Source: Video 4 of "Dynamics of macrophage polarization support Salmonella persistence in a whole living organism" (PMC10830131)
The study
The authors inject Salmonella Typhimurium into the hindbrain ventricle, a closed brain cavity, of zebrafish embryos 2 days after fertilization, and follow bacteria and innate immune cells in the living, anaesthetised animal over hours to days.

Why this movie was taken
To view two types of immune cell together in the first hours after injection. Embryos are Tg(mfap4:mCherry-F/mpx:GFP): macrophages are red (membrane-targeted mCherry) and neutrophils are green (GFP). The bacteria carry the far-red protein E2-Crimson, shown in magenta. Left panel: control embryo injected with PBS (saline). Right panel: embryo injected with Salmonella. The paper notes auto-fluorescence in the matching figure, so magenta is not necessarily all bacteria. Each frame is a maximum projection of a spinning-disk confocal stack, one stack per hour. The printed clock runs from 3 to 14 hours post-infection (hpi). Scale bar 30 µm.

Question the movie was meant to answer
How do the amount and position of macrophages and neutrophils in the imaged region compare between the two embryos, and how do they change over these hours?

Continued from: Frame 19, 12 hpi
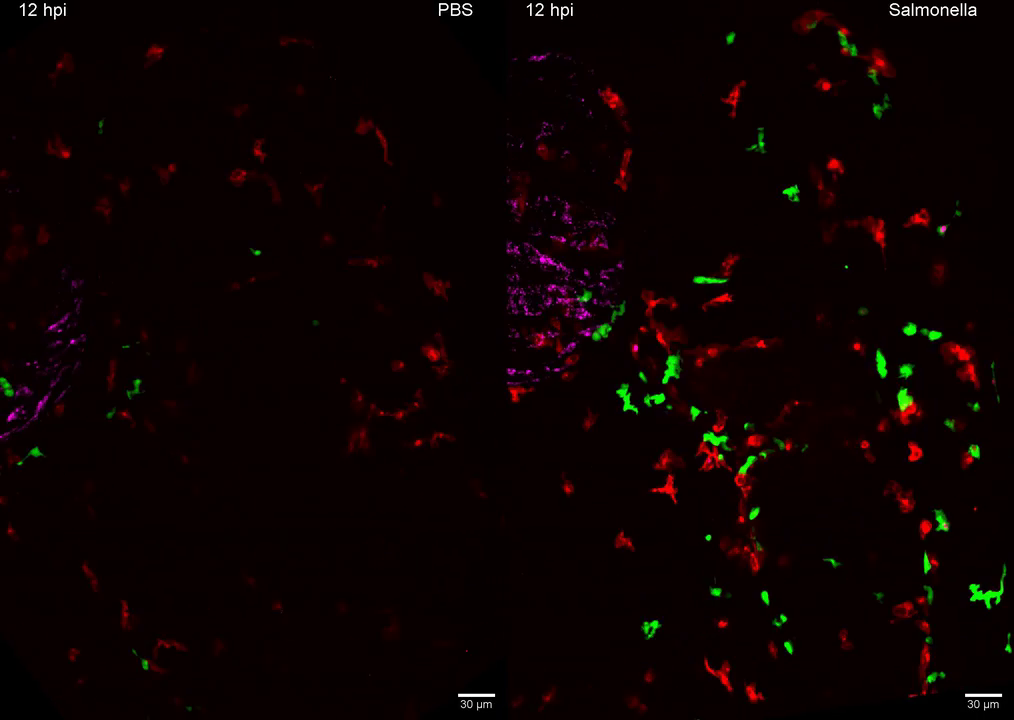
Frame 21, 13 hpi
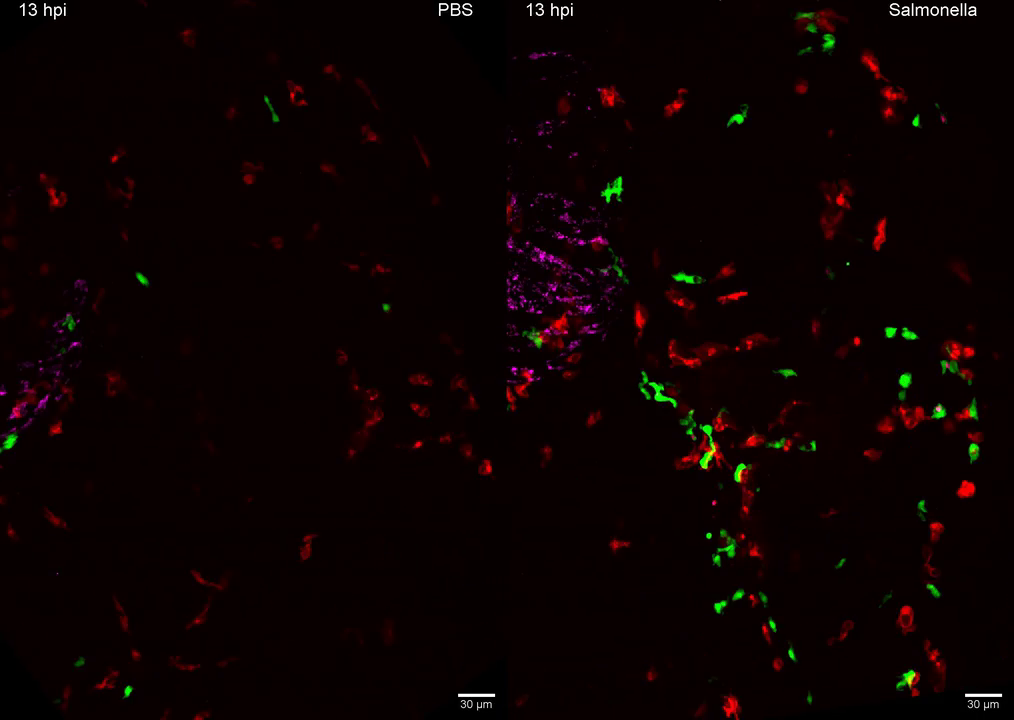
The infected embryo's neutrophils are lining up with macrophages in the second group. The clumps that lay near the eye at 12 hpi have given way to a file of stretched cells leading to a branched macrophage. One long neutrophil lies across it and another curves around a macrophage below. These shapes suggest crawling cells in contact, perhaps following macrophage-derived attractant, though overlap in projection could mimic contact. A small round GFP body farther down has not moved, as expected of a dead neutrophil fragment still uncleared.

On the original flank, the file has thinned and the large, branched neutrophil or group beyond it has gone. A macrophage near the lower end encloses a large dark space, probably a vacuole.

A compact neutrophil with an E2-Crimson spot now sits about 90 µm back up the flank, within 10 µm of where a carrier sat at 11 hpi. If it is the cell seen lower down at 12 hpi, it reversed; alternatively, the 11 hpi carrier stayed and was out of depth at 12 hpi. Either way, cargo shows no steady outward spread. The second group's bright spot is missing from its former place. A smaller spot lies lower in the tract, with no clear host cell, about 35 µm from a faint one already there at 12 hpi, so it is probably a separate deposit.

Saline neutrophils remain few and scattered.

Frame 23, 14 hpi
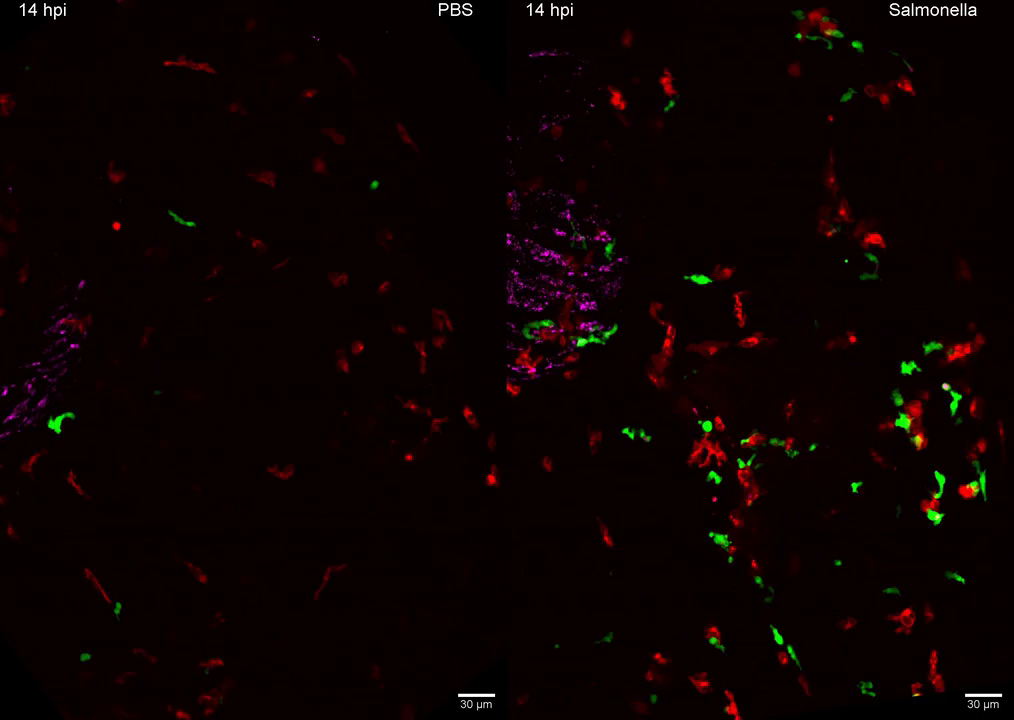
The infected embryo's neutrophils have regrouped around macrophages on the original flank and broken up their file in the second group. On the flank, irregular and stretched neutrophils press against macrophages in two clusters, some with overlapping mfap4 signal, suggesting contact, uptake or projection. In the second group, the branched macrophage has stayed, but the long neutrophil across it has left and a rounded one sits beside it, so that contact was brief. Stretched neutrophils now lie along the eye's lower border, possibly having moved there.

The flank's E2-Crimson spot now fills a small, round GFP-positive body about 20 µm away, beside an elongated neutrophil. Its carrier may have shrunk while dying, which could expose bacteria to new phagocytes. The small spot lower in the second tract has stayed within a few micrometres while neutrophils around it moved, as expected of bacteria outside motile cells or in a stationary host. The vacuolated macrophage persists.

Saline neutrophils remain few. Over 11 hours, infection has sustained a larger neutrophil presence than saline, but its GFP area has fallen by about three quarters. Its dense macrophage mass has gone, leaving two dispersed tracts.

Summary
Macrophages engulf microbes and neutrophils are fast-arriving killers; bacterial products and host chemokines are known to recruit both. By 3 hpi the Salmonella-injected embryo already had a dense macrophage mass with many neutrophils, some rounded, within it and along its flank, so most recruitment probably preceded filming. From 4 to 6 hpi the mass dispersed, leaving two macrophage-rich tracts, one of them already present at 3 hpi. Neutrophils clustered, dispersed and regrouped along the original flank, as expected if local attractant sources appear and fade, while their total fell. At 9 hpi many there had rounded into a column while others appeared in the second tract, with little loss from the flank, so many were probably new to the field. The tracts held equal neutrophil signal at 10 hpi and the second led at 11 hpi. By 14 hpi neutrophil GFP area was about a quarter of its 3 hpi value, through departure, death, engulfment or depth shift. In zebrafish infected at another site, Salmonella kills neutrophils and macrophages (PMC12830592), but no death reporter is used here. Compact E2-Crimson spots, probably bacteria, lay within or beside neutrophils and near macrophages until the end, so complete clearance is not evident; saline showed almost none outside the eye. In saline, sparse macrophages and a few neutrophils moved without gathering.

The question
The movie answers partly. Position is clear: infection concentrates both cell types at 3 hpi, then spreads them along two tracts (6, 9, 11 and 14 hpi), while saline cells stay scattered. Neutrophils outnumber those in saline in every frame: automated counts give about 120 against 7 at 3 hpi and 50 against 5 at 14 hpi. Macrophages also stay in excess, but the excess narrows, from roughly 2.5-fold by count at 3 hpi to about 1.3- to 1.7-fold at 14 hpi, and counts within the mass are underestimates. The mfap4 signal dims in saline as well, so bleaching or depth contributes to the apparent macrophage decline; saline GFP does not fall, so the neutrophil decline is harder to dismiss. With one embryo per condition, different views of the two heads, flattened stacks and no frames before 3 hpi, the movie cannot establish typical numbers, when recruitment began, or why cells declined. In other infected embryos of the study, neutrophils likewise cluster briefly and decline, but a dense macrophage cluster is still present at 14 hpi, so dispersal of the mass may not be general.

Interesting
1. Macrophages and neutrophils settle along two tracts, about 165 µm apart, beside a sparsely occupied space (6–14 hpi). They lie on either side of the presumed midline, so they may follow ventricle walls, the hindbrain's outer edges or vessels. The pattern is clear; its anatomical basis is a guess. Test: image with a vascular reporter and dextran-filled ventricle.

2. Neutrophils may carry Salmonella and pass it on. Spots overlapped elongated neutrophils (10 hpi), one lay outside GFP beside branched neutrophils (7 hpi), and one filled a small, round GFP-positive body at 14 hpi, possibly a dying carrier. In zebrafish, neutrophils hand fungal spores to macrophages (PMC6746390). Confidence is moderate for cargo, low for transfer, because E2-Crimson is mixed into the mfap4 display and a macrophage host is hard to prove. Test: single-plane imaging every minute with separate channels and a death marker, then deplete neutrophils and measure bacteria inside macrophages.

3. Neutrophils rounded in a column at 9 hpi, and irregular or stretched cells largely replaced it at 10 hpi. Rounding may be a reversible pause rather than death, but the flank lost about 30% of its neutrophil signal in that hour, so replacement or death of rounded cells also fits. Confidence is low. Test: photoconvert rounded cells and follow their movement and caspase activity, with and without leukotriene B4 blockade.

